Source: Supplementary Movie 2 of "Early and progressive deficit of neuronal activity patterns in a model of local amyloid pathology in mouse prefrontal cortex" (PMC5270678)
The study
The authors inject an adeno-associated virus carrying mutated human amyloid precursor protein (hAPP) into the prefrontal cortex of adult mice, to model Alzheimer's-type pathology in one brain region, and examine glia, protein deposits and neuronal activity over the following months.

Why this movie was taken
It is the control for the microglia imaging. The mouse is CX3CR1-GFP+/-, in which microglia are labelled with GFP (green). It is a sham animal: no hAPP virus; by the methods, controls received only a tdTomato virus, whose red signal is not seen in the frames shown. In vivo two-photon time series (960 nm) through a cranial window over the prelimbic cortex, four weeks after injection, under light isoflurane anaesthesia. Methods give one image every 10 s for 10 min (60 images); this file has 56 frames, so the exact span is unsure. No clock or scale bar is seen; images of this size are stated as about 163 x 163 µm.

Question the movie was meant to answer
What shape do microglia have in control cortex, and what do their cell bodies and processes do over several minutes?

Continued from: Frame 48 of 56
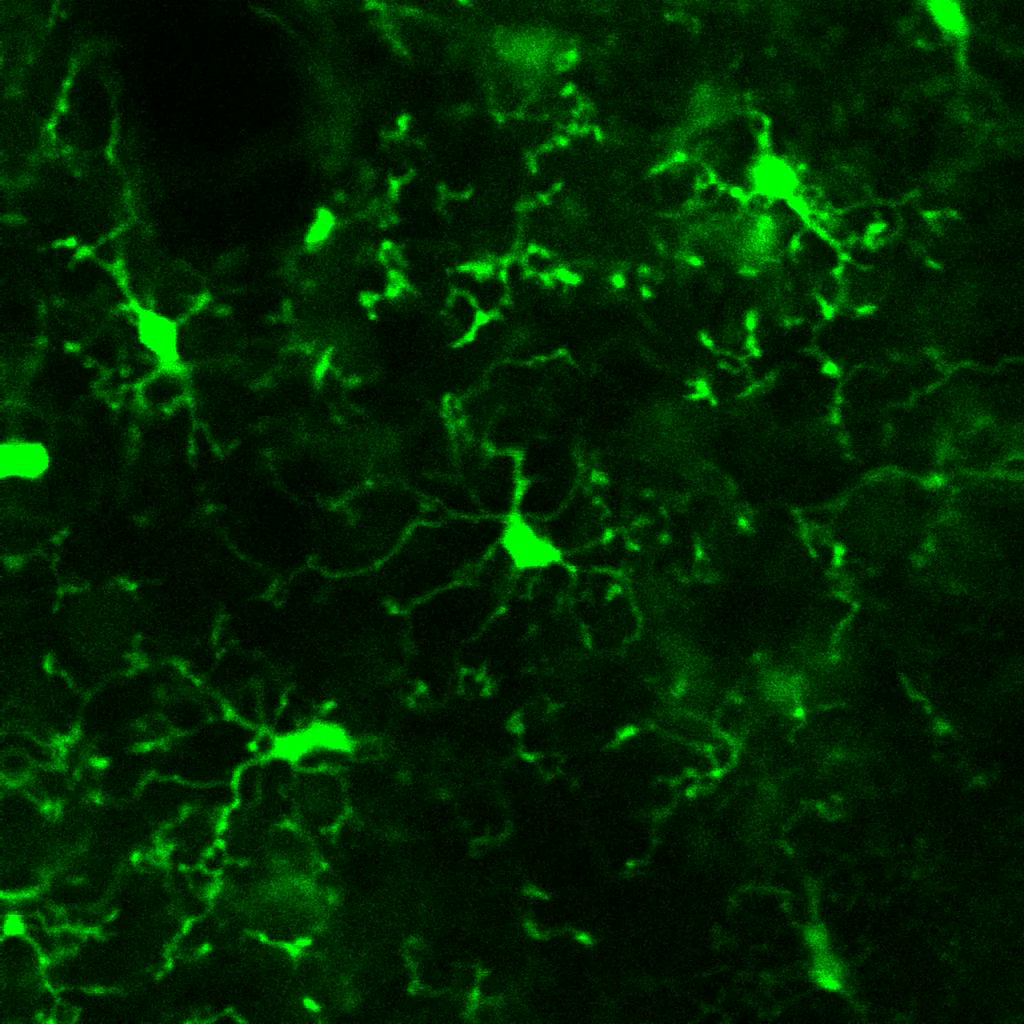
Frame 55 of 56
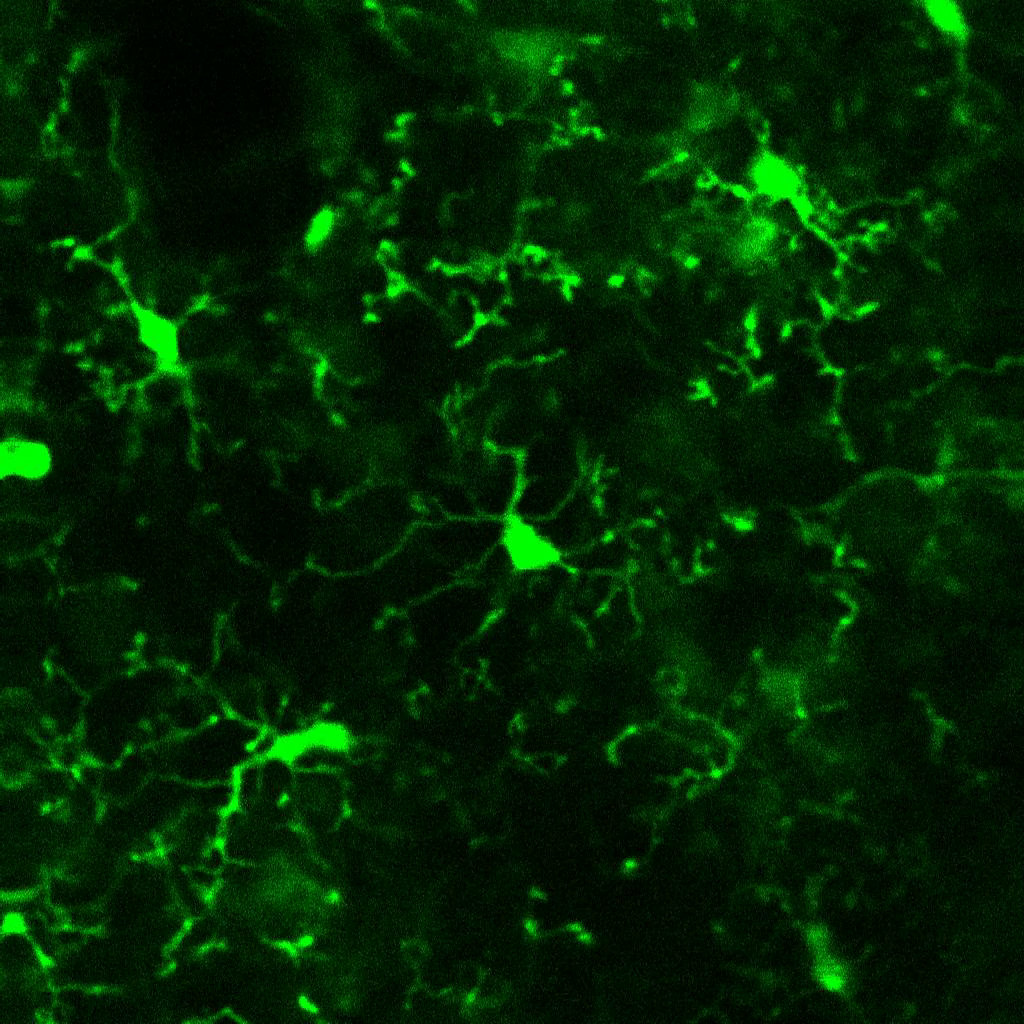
The microglia keep surveying, and the central cell repeats a sequence seen earlier beyond its upper neighbour: a swollen tip gives way to branches. The knob beside its upper side branch elongates by mid-interval, then splits into a tuft of fine twigs a few micrometres long. This strengthens the idea that swellings can hold cytoplasm and membrane for new twigs, though earlier knobs also vanished without branching.

The lower-left cell brightens its main descending branch by about a third, probably as more cytoplasm enters it, although a slight tilt into the plane would look similar. Beside the upper neighbour's shortened side process, a ring 2–3 µm across, closed for much of the middle of the movie and mostly open more recently, closes again by mid-interval and persists. It may be wrapping something unlabelled, such as a synapse or debris, but a bent twig would look the same. On that cell's other side, a knobbed fragment becomes a branched twig. The hooked arbor piece reaches about 3 µm farther on one side, while its lower hook shrinks. The process that lost its hook shortens slightly more, then holds.

Through about nine minutes, if the 10 s cadence holds, ramified cells kept their somata fixed while twigs turned over without a shared target. That supports baseline surveillance, at least under isoflurane.

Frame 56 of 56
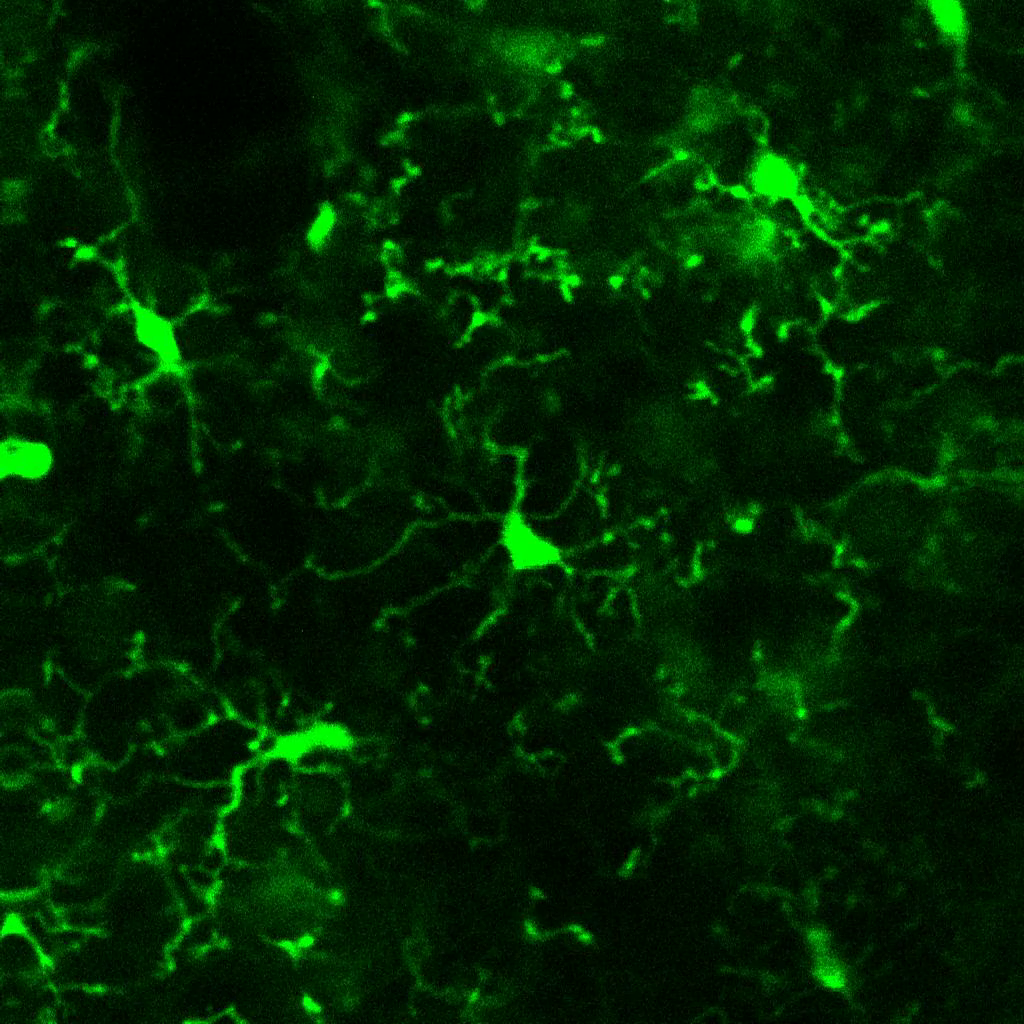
The microglia make no clear new move in this last interval, only about 10 s if the stated cadence holds. At the few micrometres per minute of ordinary surveillance, a tip would advance well under a micrometre in that time, so the slight fading and reshaping of fine twigs cannot be separated from frame-to-frame flicker. The central cell's new tuft and the loop on its upper neighbour's side process both persist, so neither was a one-frame artefact, but what the loop encloses, if anything, remains unknown.

The movie therefore ends with ramified cells, fixed somata and no shared target, a plausible baseline for comparison with hAPP animals. It cannot show what the tips touched, whether any microglia were molecularly activated, or how far isoflurane altered their motion, and a single plane leaves some gains and losses ambiguous.

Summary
Microglia hold their somata in place while remodelling fine processes and a few larger branches, probably by local actin assembly and disassembly, so each cell can sample new spots without migrating. Times assume the 10 s cadence. Over the first 2.3 min (frames 1–15), twigs appeared, lengthened and reversed, and a swelling slid about 5 µm along an existing process without extending it. Between frames 8 and 34, the central cell steadily withdrew a thick upper side branch by about 9 µm, fastest at the end. A cluster regrew a side twig around frame 19, lost its knob by frame 28 and drew in the rest by about frame 38, while a knobbed twig nearby forked. Between frames 5 and 34, the cell beside the dark area also lost at least 7 µm of its process toward the field edge, which was still missing at the end. By 7.8 min (frame 48), the upper neighbour's side process and a long hooked process had each shortened by 7–8 µm. By 9.2 min (frame 56), the central cell had a new tuft and the lower-left cell a brighter main branch. Gains and losses stayed mixed, without a shared target, which fits surveillance. Crossing the optical plane explains some changes.

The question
The movie answers this clearly for shape and general behaviour, and partly for process dynamics. In this sham cortex, microglia are ramified, with compact somata (about 8 µm in the central cell) and thin, branched processes, as frames 1 and 56 show. The four clearest somata stay within about 0.5 µm of their mean positions across all frames. Most processes extend, retract, fork and pause over a minute or two: frames 8–15 show reversal, 15–28 gain then partial loss, 28–34 branching, and 41–48 retraction. A stout branch took about four minutes to withdraw, and the hooked process kept its reach for about seven before shortening. Rates and net turnover remain uncertain because one plane misses tilted branches. One animal under isoflurane cannot define all control cortex, and no amyloid comparison is shown.

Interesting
Swollen tips sometimes become branches (frames 28–34 and 48–55), but a swelling can also travel along a process and vanish while the tip stays still (frames 8–22). Swellings may carry cytoplasm or membrane, or mark brief contacts. I am moderately sure of the sequences but not their cause. Volumetric imaging with F-actin and synapse reporters could separate these.

Beside the upper neighbour's side process, a ring 2–3 µm across is closed in most frames from 28 to 42, mostly open from 43 to 49, and closed again from 51. A ring about 6 µm across near the field edge appears in frames 1–56. They might enclose a synapse or debris, and a capillary or cell body, respectively. Confidence is low. Vascular dye and neuronal labelling, then correlative electron microscopy, would test this.

A bright, elongated body beside the dark area, and a rounded one at the field edge, show no clear processes (frames 1–56). CX3CR1-GFP also labels monocytes and some perivascular macrophages, so these may not be microglia. Confidence is low to moderate, since processes could lie outside the plane. Z-stacks, vascular dye, and P2RY12 and CD206 staining could identify them.

